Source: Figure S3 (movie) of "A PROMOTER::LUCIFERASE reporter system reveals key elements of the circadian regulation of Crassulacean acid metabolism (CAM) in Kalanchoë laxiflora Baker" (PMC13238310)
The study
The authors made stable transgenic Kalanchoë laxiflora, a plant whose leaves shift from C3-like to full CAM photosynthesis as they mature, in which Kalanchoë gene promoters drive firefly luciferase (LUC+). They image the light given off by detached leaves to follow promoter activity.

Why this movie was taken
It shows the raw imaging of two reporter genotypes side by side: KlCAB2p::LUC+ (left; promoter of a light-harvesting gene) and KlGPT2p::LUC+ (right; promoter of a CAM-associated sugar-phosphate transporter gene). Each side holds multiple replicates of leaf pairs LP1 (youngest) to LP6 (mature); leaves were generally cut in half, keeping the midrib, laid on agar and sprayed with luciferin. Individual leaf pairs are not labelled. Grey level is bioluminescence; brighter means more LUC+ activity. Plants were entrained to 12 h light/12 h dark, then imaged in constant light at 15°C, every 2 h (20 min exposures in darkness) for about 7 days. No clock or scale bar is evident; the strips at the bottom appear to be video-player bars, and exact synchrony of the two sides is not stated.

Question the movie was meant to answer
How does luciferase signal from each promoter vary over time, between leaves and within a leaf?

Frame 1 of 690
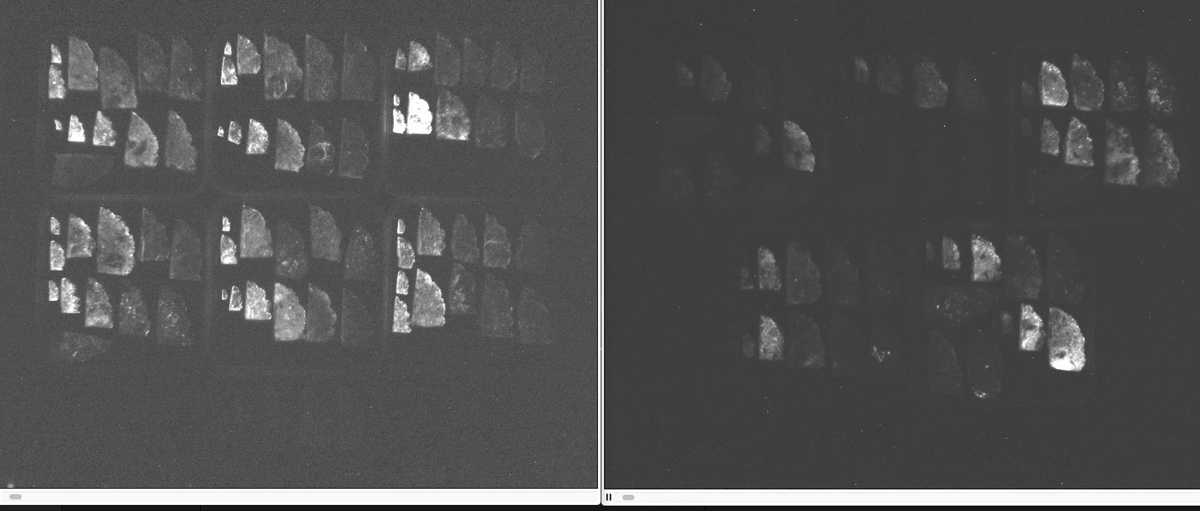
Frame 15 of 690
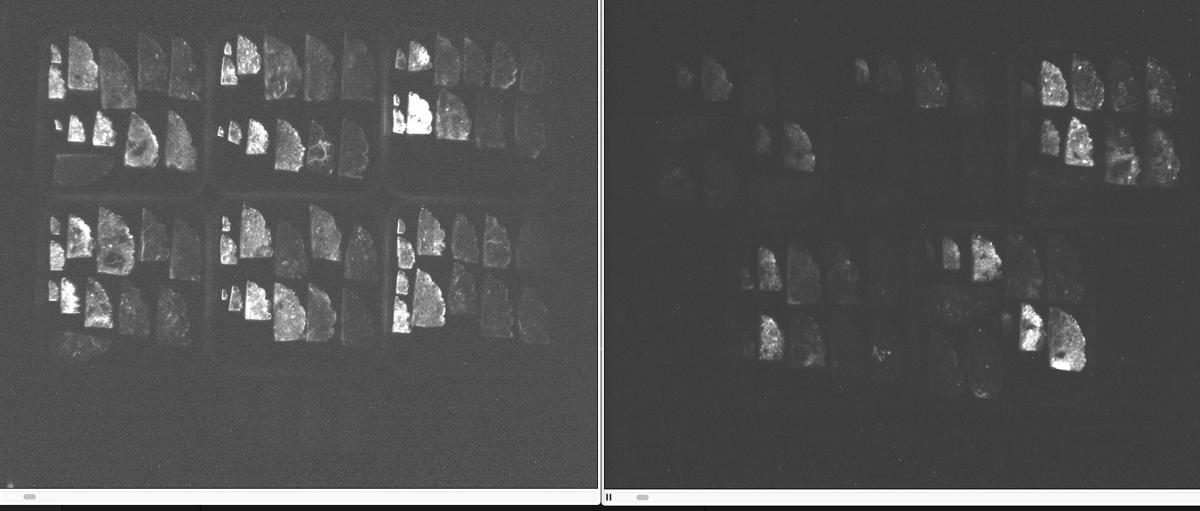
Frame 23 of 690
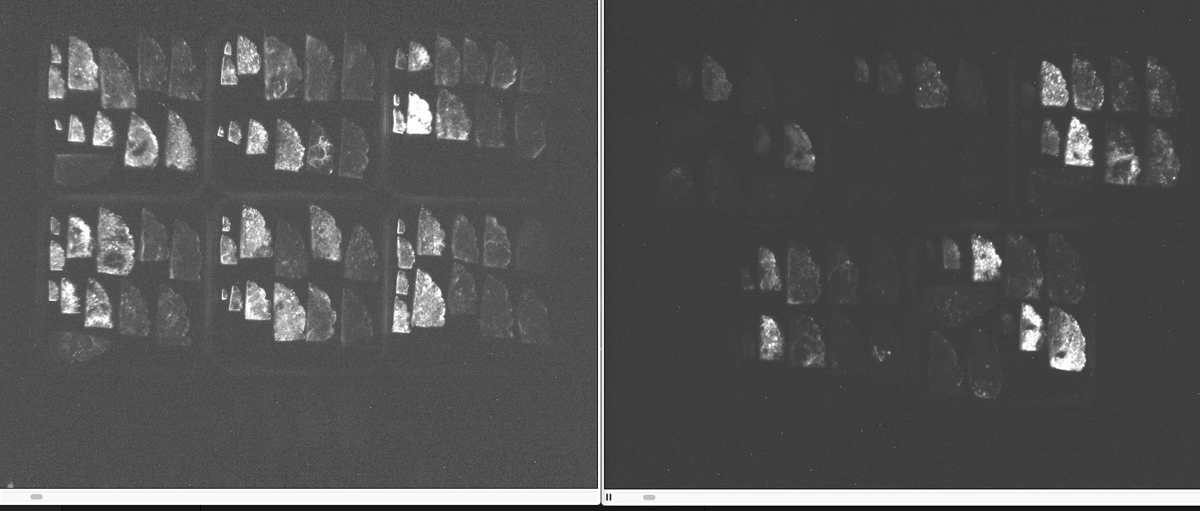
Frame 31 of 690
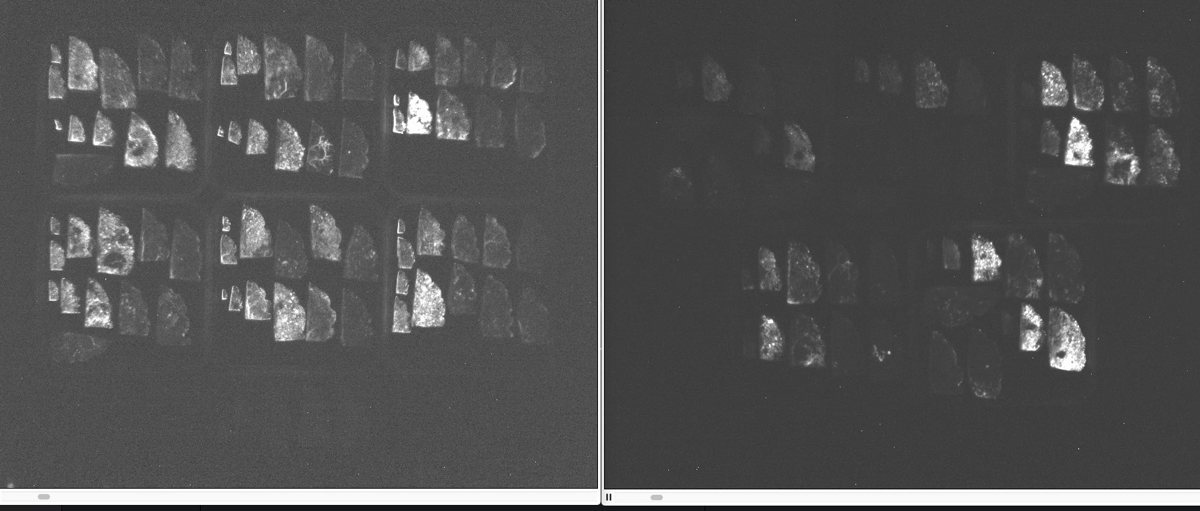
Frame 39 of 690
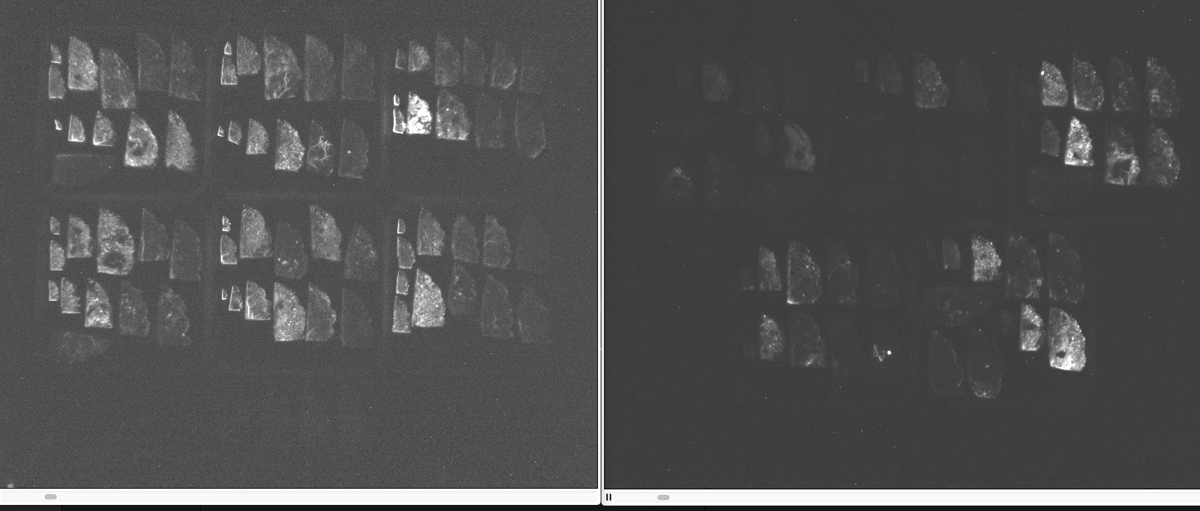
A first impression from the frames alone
The leaf-age gradient in KlCAB2 output collapses after detachment, while several of the smallest KlGPT2 halves drift upward. Seen: the smallest KlCAB2 halves start far brighter than the largest and lose most of their light over the week. Broad, dim leaves keep or gain light, so whole large blades are easier to make out from about frame 256 than at frames 59-99. Several of the smallest KlGPT2 halves fade first, then cycle upward from mid-recording. Inference: detached young leaves may keep maturing toward CAM-type expression, or all leaves may acclimate to the imaging light and 15°C and converge. Opposite slow trends in the two reporters in small leaves are hard to explain by luciferin loss alone, but the genotypes and plates differ.

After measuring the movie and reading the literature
Youngest cut leaves shift two reporters in opposite directions
Over a week after cutting, all 12 of the youngest Kalanchoë leaf halves with a light-harvesting-gene reporter lost much of their glow, while the 7 measurable smallest halves with a CAM-gene reporter ended on an upswing, three of them brightening throughout and four only after an early fade.

A Kalanchoë leaf begins life doing C3-like photosynthesis and becomes a CAM leaf as it matures. This movie follows cut leaves of six ages for a week with reporters for a light-harvesting gene (KlCAB2) and a CAM-associated sugar-phosphate transporter (KlGPT2). The tests that would settle cause, a constitutive luciferase line, fresh luciferin, transcripts and malate over time, are not in the movie; the mechanism is untested.

The KlCAB2 half is firm. In 12 of 12 youngest halves, on all 6 plates, light falls beneath the daily rhythm to a median 40% of the first full cycle, in peaks, troughs and every window tried. LP2 keeps 81%, LP3 and LP4 about 100%, and LP6 gains 27%. The LP1/LP6 contrast shrinks from 7.1 to 1.9, but LP2 is still about fourfold brighter than LP6, so "collapse" is too broad. Across the 12 halves, smaller leaves lose more (rho 0.89); within plates this holds in only 4 of 6.

The KlGPT2 half is real but weaker. Of nine smallest halves, seven end above their first-cycle mean (1.2 to 4.3 times). Only three rise in both peaks and troughs; three fade first and end with higher peaks but lower troughs; one merely rebounds. Yet 36 of 37 larger halves fall, including 17 of 18 that are just as dim, so the upturn belongs to the smallest leaves.

Fading luciferin plausibly explains the first-day flash, the general KlGPT2 decline and the early fade. It cannot explain the late upturn, and it fits poorly with a CAB2 fall concentrated in LP1 while similarly bright older halves hold steady. I infer an age-specific change in reporter expression. Its direction matches attached leaves of a sister species (Fig. 2). Against maturation, the leaves hardly grow, CAB2 drops past LP2 and LP3 levels, and KlGPT2 LP2 does not climb towards LP3. A detachment or sugar response is at least as likely, since Arabidopsis GPT2 is induced when leaves accumulate sugar; margin or cut-base tissue may contribute.

The paper already plots both LP1 trends (Figs 3C, 4C). Its text discusses period, phase and the LP3 maximum, not these drifts, their opposition or size dependence. I found no close precedent in the searches. What remains new is small: the pairing, the per-half counts and the size trend. Limits: one line per reporter, leaf pairs assigned by eye, unmatched plates, no companion movie, supplements unread.

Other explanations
1. Detachment or carbon-status response (cut sink leaf, 15 C, weak constant light, early senescence), about 0.35. For: leaves cut and laid on water agar; Arabidopsis GPT2 rises when leaves are fed or accumulate sugar (PMC6609314). Against or unknown: cut LP1 may starve; older leaves were cut too and do not raise GPT2. No sugar data.
2. Luciferin depletion, loss of uptake, or the initial flash, about 0.2 as main cause of the KlCAB2 LP1 fall. For: one spray; Arabidopsis detached-leaf traces decline (Fig. 6B,D), though whole-seedling traces do not (Fig. 5A); brighter leaves fall more; tiny explants may hold less substrate. Against: LP2/LP3 halves of similar brightness keep 0.5-1.3 while LP1 keeps 0.2-0.6; substrate loss cannot raise a signal. The early fade in 4 of 7 KlGPT2 small halves fits it.
3. Small-explant damage or drying, about 0.1. For: loss tracks area across plates; the smallest KlCAB2 halves (<80 px) have no KlGPT2 size match. Against: edge and core fall alike, rhythm persists, and KlGPT2 halves of 151-270 px brighten where 4 KlCAB2 halves of 146-237 px lose 38-56%.
4. Margin or cut-base activation in KlGPT2 small halves (plantlet primordia, wound). For: late signal is patchy, often near the margin or base; detachment induces plantlets in some Kalanchoe (PMC9268976). Against: core rises as much as the 2-pixel edge. May contribute; does not explain KlCAB2.
5. Scatter, box drift, display scaling, window choice: <0.05 for KlCAB2 LP1 and for D1.1, D2.1, E2.1; window choice does matter for B1.1 and slightly for C1.1 and E1.1.

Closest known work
Nearest: PMC13238310 (source, opened). Same data; plots both LP1 drifts (Figs 3C, 4C) and the attached LP1/LP6 transcript contrast (Fig. 2). Left as new: putting the two drifts together, their per-half counts, and the size dependence.
PMC4861015 (opened at passages): detached Arabidopsis leaves of different ages with CCR2 and CCA1 LUC. Same: age affects reporter rhythm in detached leaves. Differs: period by age, not level drifting within one leaf.
PMC6609314 (opened at passages): Arabidopsis GPT2 is low until leaves are fed or accumulate sugar, or light rises; offers rival 1; no CAM or leaf-age series.
PMC9268976 (opened at passages): detachment-induced plantlets in Kalanchoe with transcriptomes; offers rival 4; no GPT2/CAB drift in the passages read.
PMC4325323 (abstract from the search; text search for GPT and chlorophyll a/b terms gave no match): petiole girdling in cassava lowers photosynthesis genes; partial analogue.
PMC4949648 (abstract only): Arabidopsis GPT2 in light acclimation of mature leaves.

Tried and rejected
Display auto-gain (backgrounds flat). Initial luciferin flash (first ~22 h excluded; KlCAB2 LP1 fall persists). Scatter from neighbours (gap boxes flat or falling). Mask choice (whole-box sums agree for the measurable halves). Window choice (KlCAB2 LP1 robust; KlGPT2 B1.1 not). Brightness-dependent burn-out (LP1 effect -0.83 +/- 0.07 in log ratio after brightness). Dimness as cause of the KlGPT2 rise (17 of 18 equally dim larger halves fall). Edge-only damage in KlCAB2 LP1 (edge and core alike). Visual gain of broad leaves at frame 256 as first timed (peak vs trough). Leaf growth as cause of KlGPT2 brightening (no enlargement). A "continuous rise" in all KlGPT2 small halves was dropped after a check. The unlabelled fourth row at lower left stays at 1-2 grey levels; its identity is unknown and it was not used as proof.

